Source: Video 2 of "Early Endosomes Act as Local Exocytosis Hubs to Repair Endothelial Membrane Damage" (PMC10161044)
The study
The authors use a two-photon laser to make a small wound in the plasma membrane of cultured human umbilical vein endothelial cells (HUVEC), film the cells live, and test which internal compartments respond and whether they matter for resealing.

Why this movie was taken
It is part of a survey of organelle markers in wounded cells. The cell expresses LAMP1-mGFP (green), a marker of late endosomes and lysosomes. FM4-64 (magenta) is a membrane-impermeable dye in the bath; it reports membrane damage by entering through the wound and labelling membranes inside. Single confocal view, 63x objective. The red triangle and small circle mark the laser-irradiated region, about 2 µm² in area, near the cell edge; white arrows are the authors' pointers to vesicles. Frames are 2 s apart; the printed clock runs from -00:02 (before wounding) to 00:56, with wounding at 0. Scale bar 10 µm. The caption does not state the buffer, presumably the standard calcium-containing one.

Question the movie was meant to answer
Does the distribution or number of LAMP1-labelled vesicles change after a membrane wound, and if so, where and when?

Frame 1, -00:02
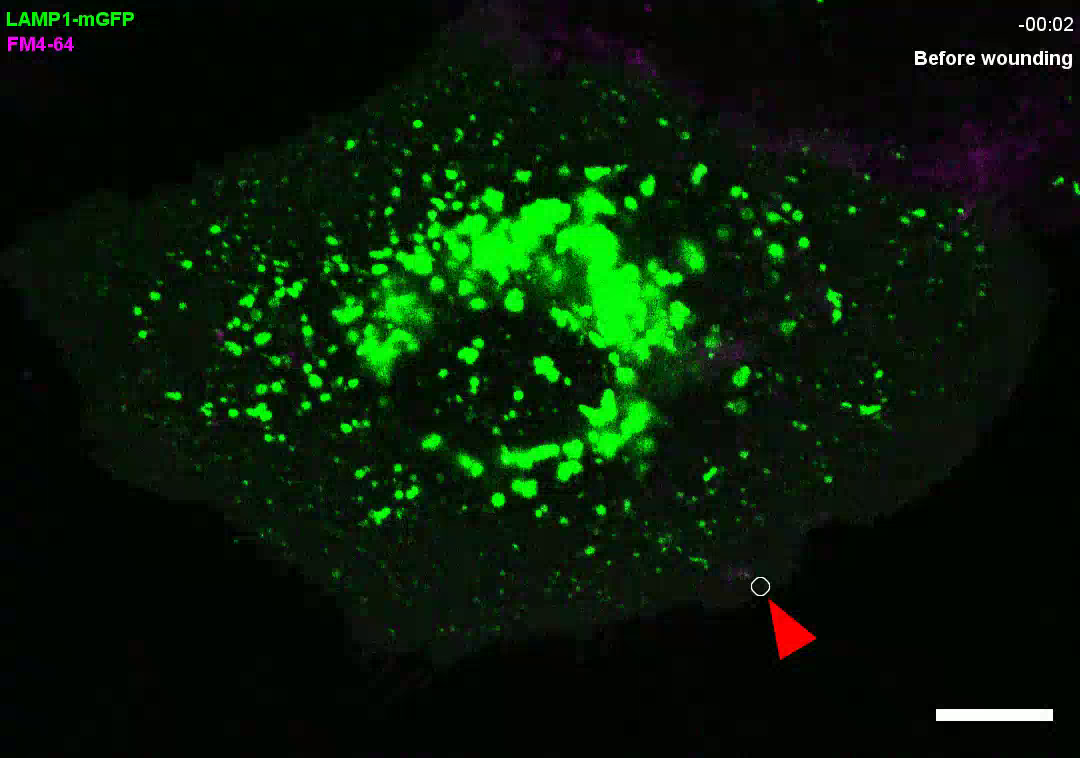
This endothelial cell is intact and its late endosomes and lysosomes are in their resting layout. LAMP1, a heavily glycosylated protein of their limiting membrane, shows the largest vesicles crowded around the dark nucleus, so densely that many merge into one mass, with smaller, separate ones scattered toward the margins. In other cells, dynein draws lysosomes toward the microtubule-organising centre while kinesins carry some outward; that balance probably sets this pattern. The faint LAMP1 haze that fills out the cell's outline may be the small pool that normally reaches the plasma membrane, though cytoplasmic background could contribute.

The laser will open the membrane at the thin cell edge, where only sparse, tiny LAMP1 vesicles lie nearby. A breach lets millimolar external calcium flood a cytosol that normally holds about 100 nM. In other cell types, this calcium drives lysosomes to fuse with the plasma membrane, which may supply membrane or release enzymes that help resealing. If that happens here, vesicles should move, vanish or change in number, perhaps first beside the wound.

FM4-64 fluoresces in lipid but cannot cross an intact bilayer. It labels faint patches, mostly along the border with what is probably a neighbouring cell, and a few weak puncta inside, one of them among the LAMP1 vesicles beyond the nucleus; these are probably membrane taken up earlier by endocytosis. The rest of the cytoplasm is nearly free of dye, so the barrier is still closed.

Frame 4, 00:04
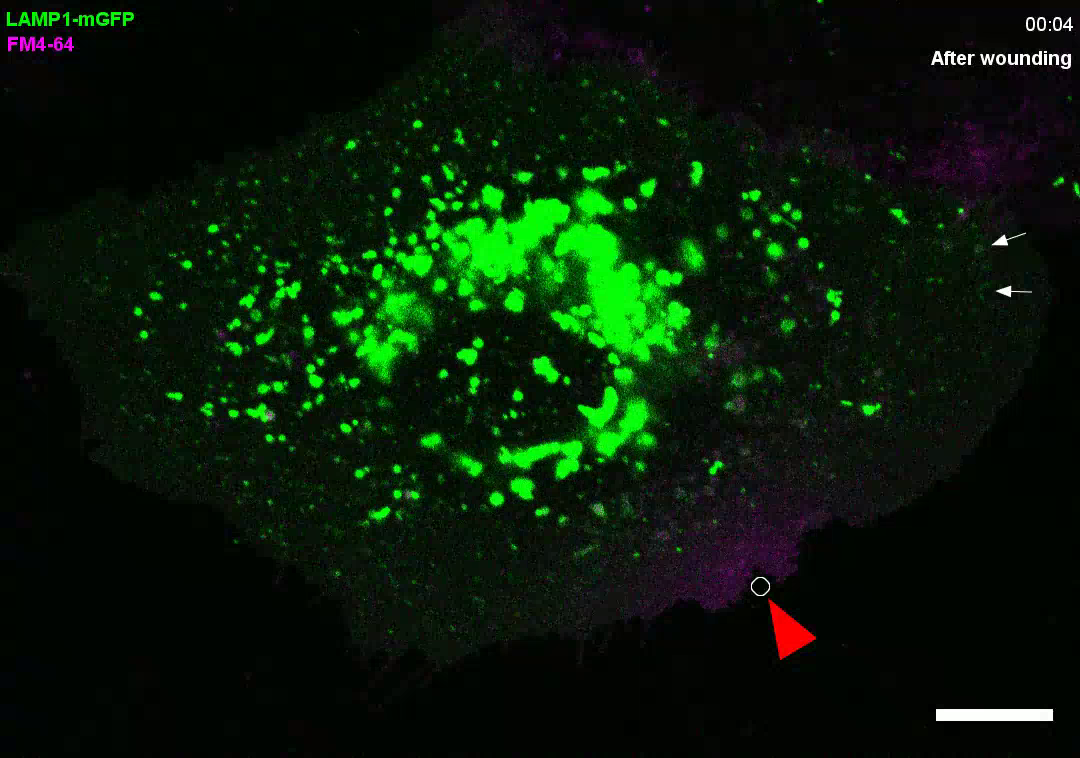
The wounded cell is rapidly losing its small peripheral LAMP1 vesicles, first beside the breach and then farther away. FM4-64 enters at the irradiated edge by 00:02 and spreads inward by 00:04, so the membrane has opened. Within 15 µm of the breach, nearly half of the vesicles are gone at 00:02 and about 70% by 00:04, whereas those near the closer lateral margin, 32-35 µm away and marked by arrows, remain at 00:02 and fade by 00:04. That order fits inward-spreading calcium triggering lysosome fusion with the plasma membrane. The diffuse LAMP1 haze does not strengthen, so delivery to the surface is not seen directly; the lost protein may be too diluted across the large membrane. Laser bleaching alone would not explain the delayed, distant loss.

The large perinuclear lysosomes barely change, so the responding pool is mainly peripheral, perhaps because it sits close to the membrane. A few larger vesicles between nucleus and wound lose LAMP1 and turn pale with FM4-64. Two more do the same on the opposite side of the nucleus, about 31 and 44 µm from the breach, one from 00:02 and the other at 00:04, although no dye has crossed the cytoplasm to reach them. Fusion pores open to the bath would explain this labelling better than dye entering through the wound, and would mean that the trigger, probably calcium, has crossed the cell within 4 s.

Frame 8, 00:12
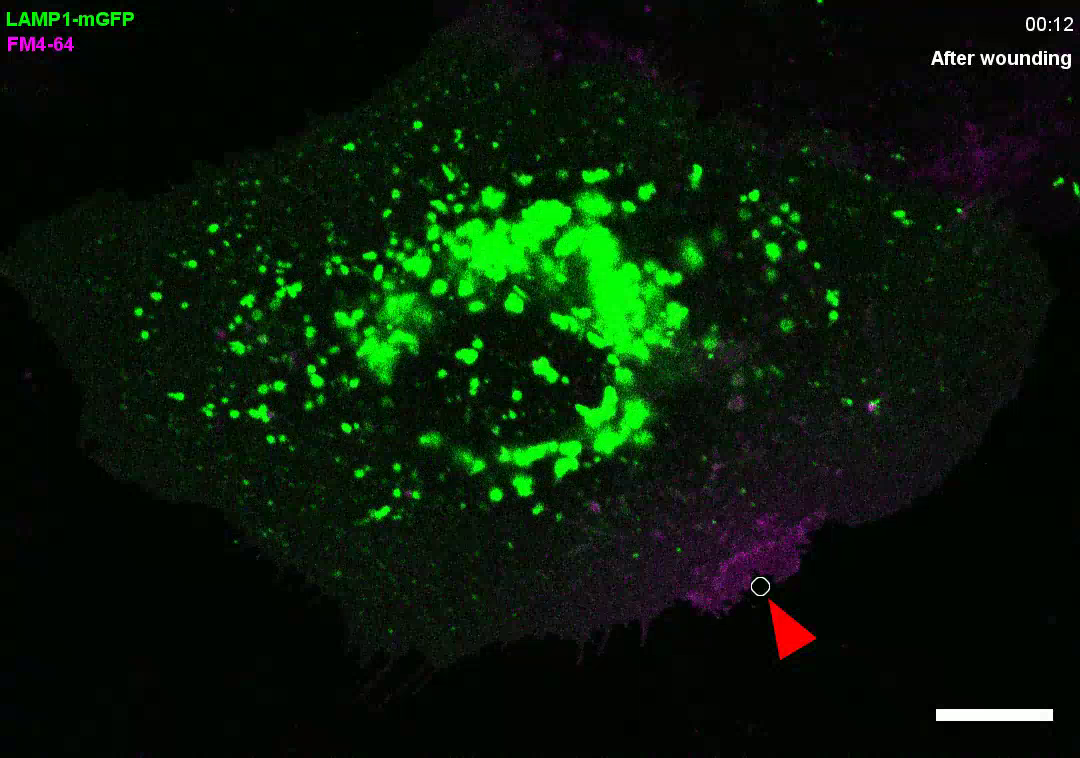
The response slows after the early loss of tiny peripheral vesicles, but some larger LAMP1 vesicles on both sides of the nucleus now lose their signal. A bright pair between nucleus and wound persists at 00:06, loses most of its LAMP1 by 00:08 and leaves small FM4-64 puncta in its place, while the perinuclear mass and most lysosomes beyond the nucleus barely change. Losses remain commonest on the wound-facing side, where calcium may stay highest.

One vesicle about 18 µm from the breach gains FM4-64 abruptly at 00:06 and loses about two-thirds of its LAMP1 by 00:12, though little dye surrounds it. At 00:12 another, beyond the nucleus and about 47 µm from the breach, gains dye and loses half of its LAMP1 in a single 2 s step. The distant vesicles that took up dye by 00:04 keep fading. Fusion pores that admit bath dye directly explain these paired changes best. Lysosomal rupture is less likely, since LAMP1 would remain on the membrane; dye in the same membrane might also quench some mGFP.

FM4-64 beside the wound brightens steeply into a textured patch, probably labelling internal membranes, and its rise slows sharply at about 00:10. It stays concentrated there, but resealing cannot yet be judged.

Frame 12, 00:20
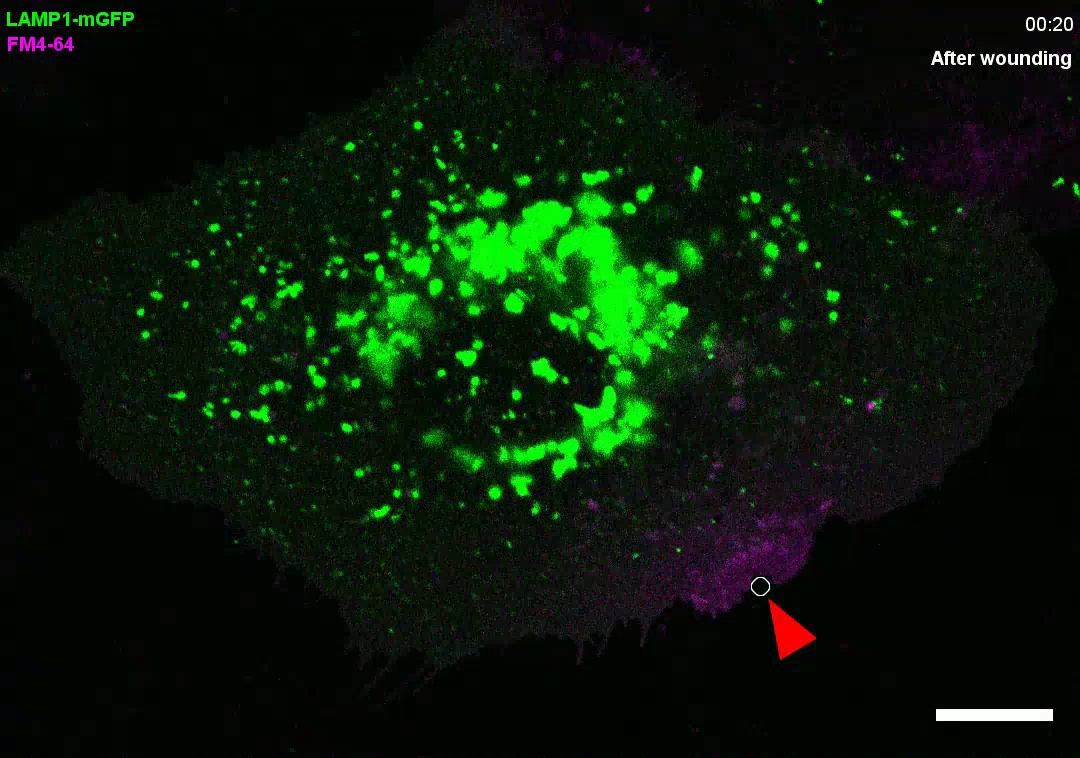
The fast phase of the lysosomal response is over, but a few vesicles complete their loss between 12 and 20 s. The vesicle beyond the nucleus, about 47 µm from the breach, which gained FM4-64 at 00:12, loses almost all its remaining LAMP1 by 00:16, and its dye fades by 00:20. Losing both labels in place fits complete merging with the plasma membrane, and dye quenching alone would not clear both; leaving the focal plane remains possible. The perinuclear mass holds its place, no vesicle visibly travels toward the breach, and the tiny peripheral ones do not return. That fits a burst from vesicles already near the plasma membrane rather than recruitment from the cell centre. The remaining lysosomes may lack docking or fusion machinery, or calcium may have fallen too low around them; this movie cannot separate these.

The FM4-64 patch beside the wound becomes smoother but neither brightens nor advances, and most of the cytoplasm stays free of strong labelling. Dye entry has probably slowed as the membrane reseals, but nearby membranes could also be trapping dye that still leaks in. The vesicle 18 µm away stays put and keeps FM4-64, either because an open pore still supplies dye from the bath or because internal membranes hold it.

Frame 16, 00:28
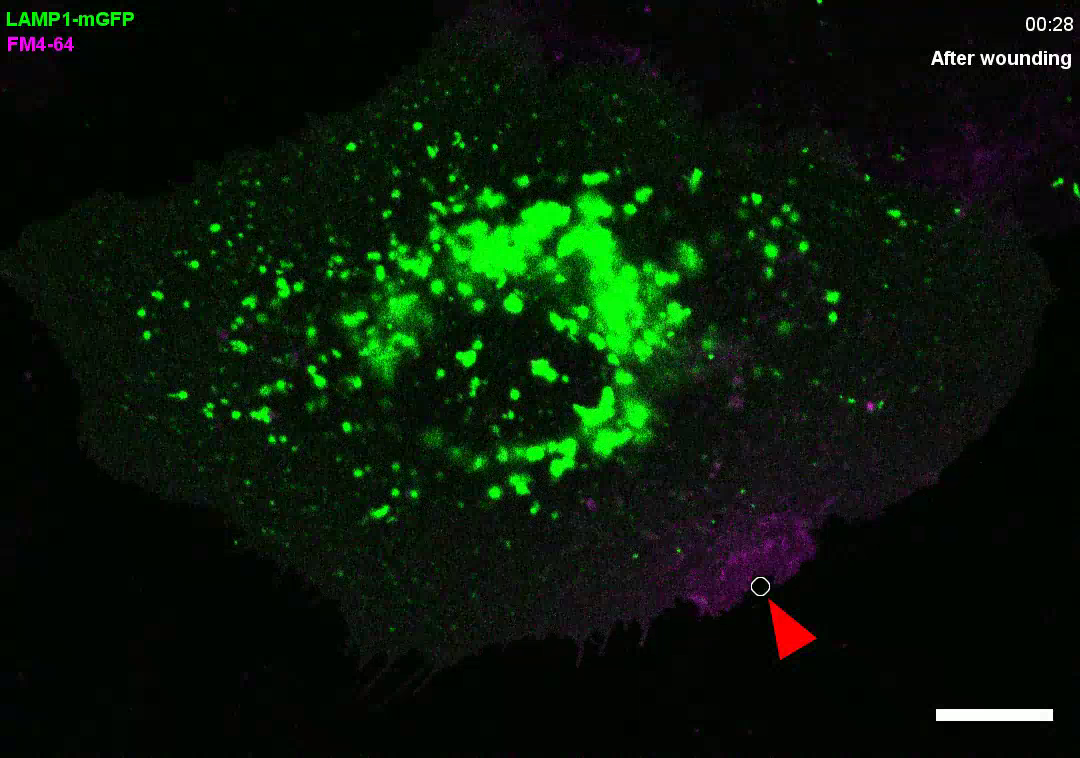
The cell enters a lull: between 20 and 28 s no further LAMP1 vesicle gains FM4-64, and most lysosomes stay put. The weak FM4-64 puncta beyond the nucleus, including one about 51 µm from the breach that was there before wounding, do not brighten, so they do not report new fusions.

Several LAMP1 vesicles beneath the nucleus fade slowly over many seconds and look blurred, without taking up dye. Drifting out of the focal plane explains this better than fusion, because the vesicles that gained dye earlier lost LAMP1 within a few seconds. Bleaching should be small, since LAMP1 vesicles in the neighbouring cell keep their brightness. The main perinuclear mass still supplies no visible traffic to the breach.

FM4-64 beside the wound stays confined and nearly constant, while the wounded margin smooths and bulges outward by roughly half a micrometre, perhaps as cortex and membrane there are rebuilt. In similarly wounded endothelial cells, dye influx typically ceases within about 30 s, which is taken as resealing [PMC11672324]; the flat signal here is consistent with that, but not yet proof of it.

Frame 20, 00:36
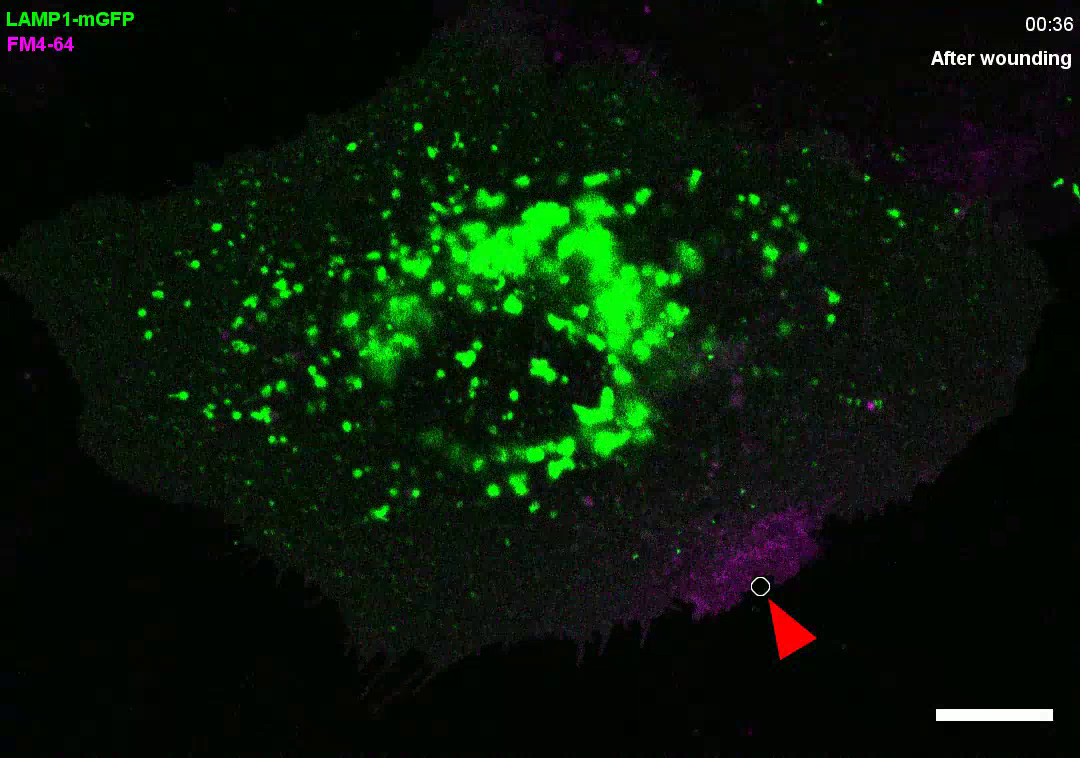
The lysosomal response is at a plateau: between 28 and 36 s the cell loses no further LAMP1 vesicles clearly. The perinuclear mass and the lysosomes beyond the nucleus only jiggle or shift by about a micrometre, with no directed run toward the breach. The emptied periphery near the wound is not restocked, which suggests that the pool ready to fuse has been largely spent and that replacing it takes longer than these seconds. Falling calcium as the membrane closes would also end fusion.

FM4-64 stays confined beside the wound, brightening only by about 5%, and the vesicle 18 µm away keeps its place and its dye. That near-stability fits a membrane that is largely resealed, though trapping of dye by local membranes remains possible.

The cell's free margin away from the wound hardly moves, and its short spikes, some visible before wounding, do not lengthen. The cell therefore shows no sign of a general contraction, even though calcium can activate actomyosin.

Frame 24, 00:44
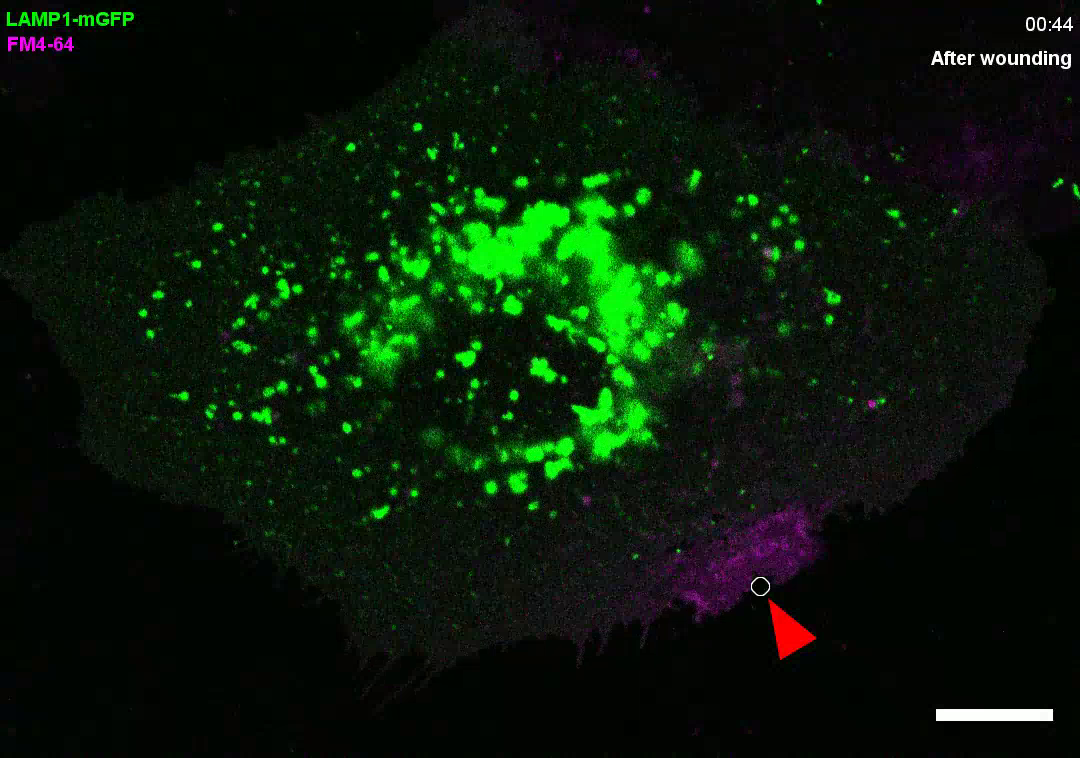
The lysosomal response has not quite ended. After the lull, a LAMP1 vesicle beside the perinuclear mass, toward the margin that faces the neighbouring cell and roughly 29 µm from the breach, turns pale with FM4-64 by 00:38. Its dye signal roughly triples between 36 and 44 s while its LAMP1 falls by more than half. Its immediate neighbours stay LAMP1-bright and no trail of dye leads to it from the wound. The likeliest cause is a late, single-vesicle fusion: a pore lets bath FM4-64 into the lumen while LAMP1 escapes into the plasma membrane. In fibroblasts, lysosomal membrane protein often stays at the fusion site instead of spreading freely [PMC439782], so incomplete loss is plausible. Lingering calcium could trigger this, though occasional unprovoked fusion cannot be excluded.

Elsewhere the perinuclear mass holds its layout, nothing moves toward the breach, and the emptied periphery is not restocked. FM4-64 beside the wound brightens by roughly a tenth, but the dye farther into the cell does not rise, so the patch becomes more sharply bounded. Slow leakage, or membrane gathering at the repair site, could cause this; resealing is still unproven.

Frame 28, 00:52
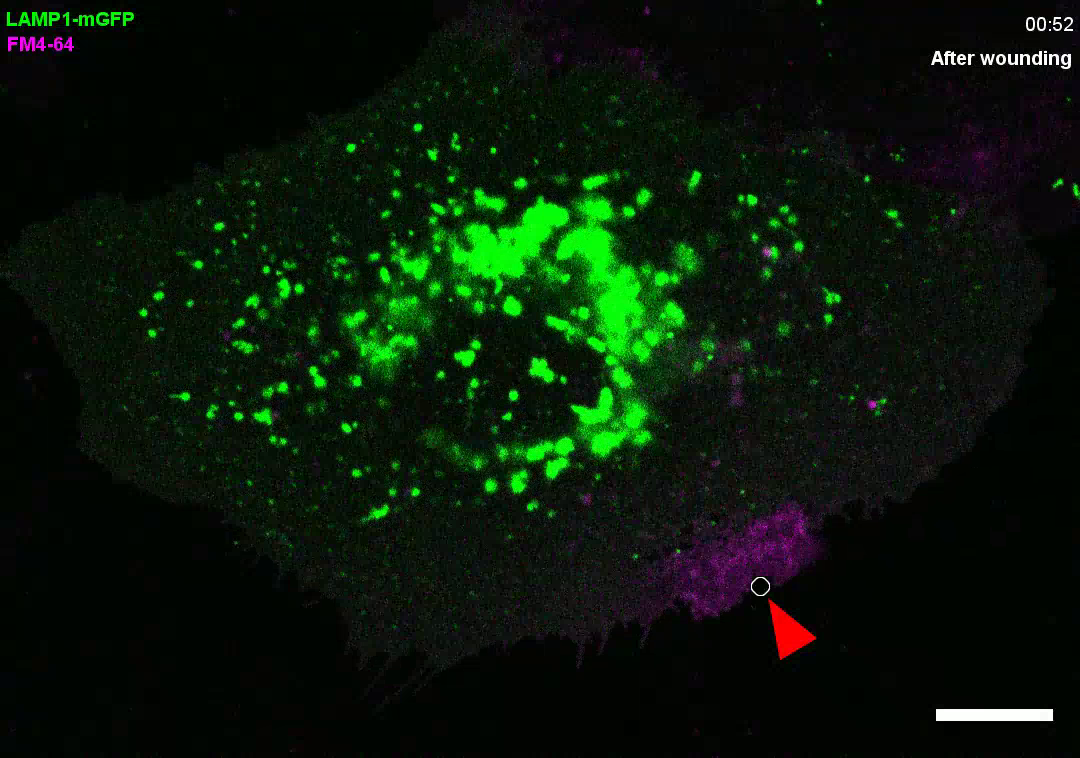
The cell is nearly quiet between 44 and 52 s. No new LAMP1 vesicle clearly disappears, and the perinuclear mass keeps its layout.

The clearest continuing change is in the vesicle 29 µm from the breach that took up FM4-64 at 38 s: it gains about a third more dye while its remaining LAMP1 falls only slightly, so it turns from pale to mostly FM4-64-labelled by 52 s. A persistent fusion pore would explain this, because the bath still contains FM4-64 and can keep supplying it to internal membranes. The slow change in LAMP1 suggests that most of what could leave has gone and that the rest is held in place.

The periphery near the wound is not visibly restocked, so replacing the lost vesicles probably takes longer than this movie. FM4-64 beside the breach brightens by only about 5% and widens slightly along the edge, without spreading deeper into the cell. That fits a membrane that is resealed or nearly so, although slow entry cannot be ruled out, and the cell's lysosomal response alone cannot show that these fusions caused any resealing.

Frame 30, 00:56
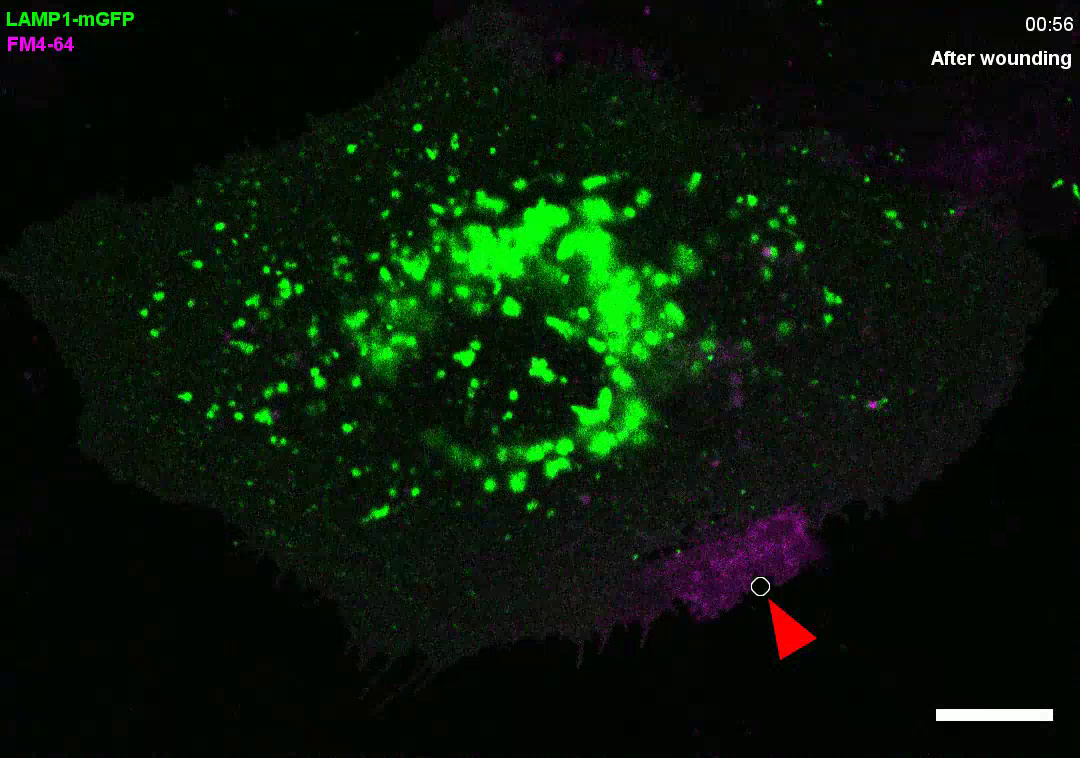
The cell ends the movie with its lysosomal response essentially over: between 52 and 56 s no LAMP1 vesicle clearly disappears, none travels toward the breach, and the perinuclear vesicles only jiggle. The emptied wound-side periphery is still not restocked, and the dye-labelled vesicles 18 and 29 µm away keep FM4-64. Dye beside the breach no longer increases, so resealing remains likely but not proven.

LAMP1 vesicles therefore do change after wounding: the cell loses many small peripheral ones, mostly within 4 s and most heavily near the wound, then a few larger ones on the wound-facing side by 12 s. Single vesicles on the far side of the nucleus, 31-47 µm away, also respond between 2 and 16 s, and one 29 µm away responds at 38 s. The large perinuclear pool mostly stays. Fusion of vesicles already near the plasma membrane, probably driven by calcium, explains this better than recruitment from the centre. Neither calcium nor fusion was measured directly, and a single optical section cannot exclude some vesicles leaving focus. Blocking lysosome fusion would test whether resealing depends on it.

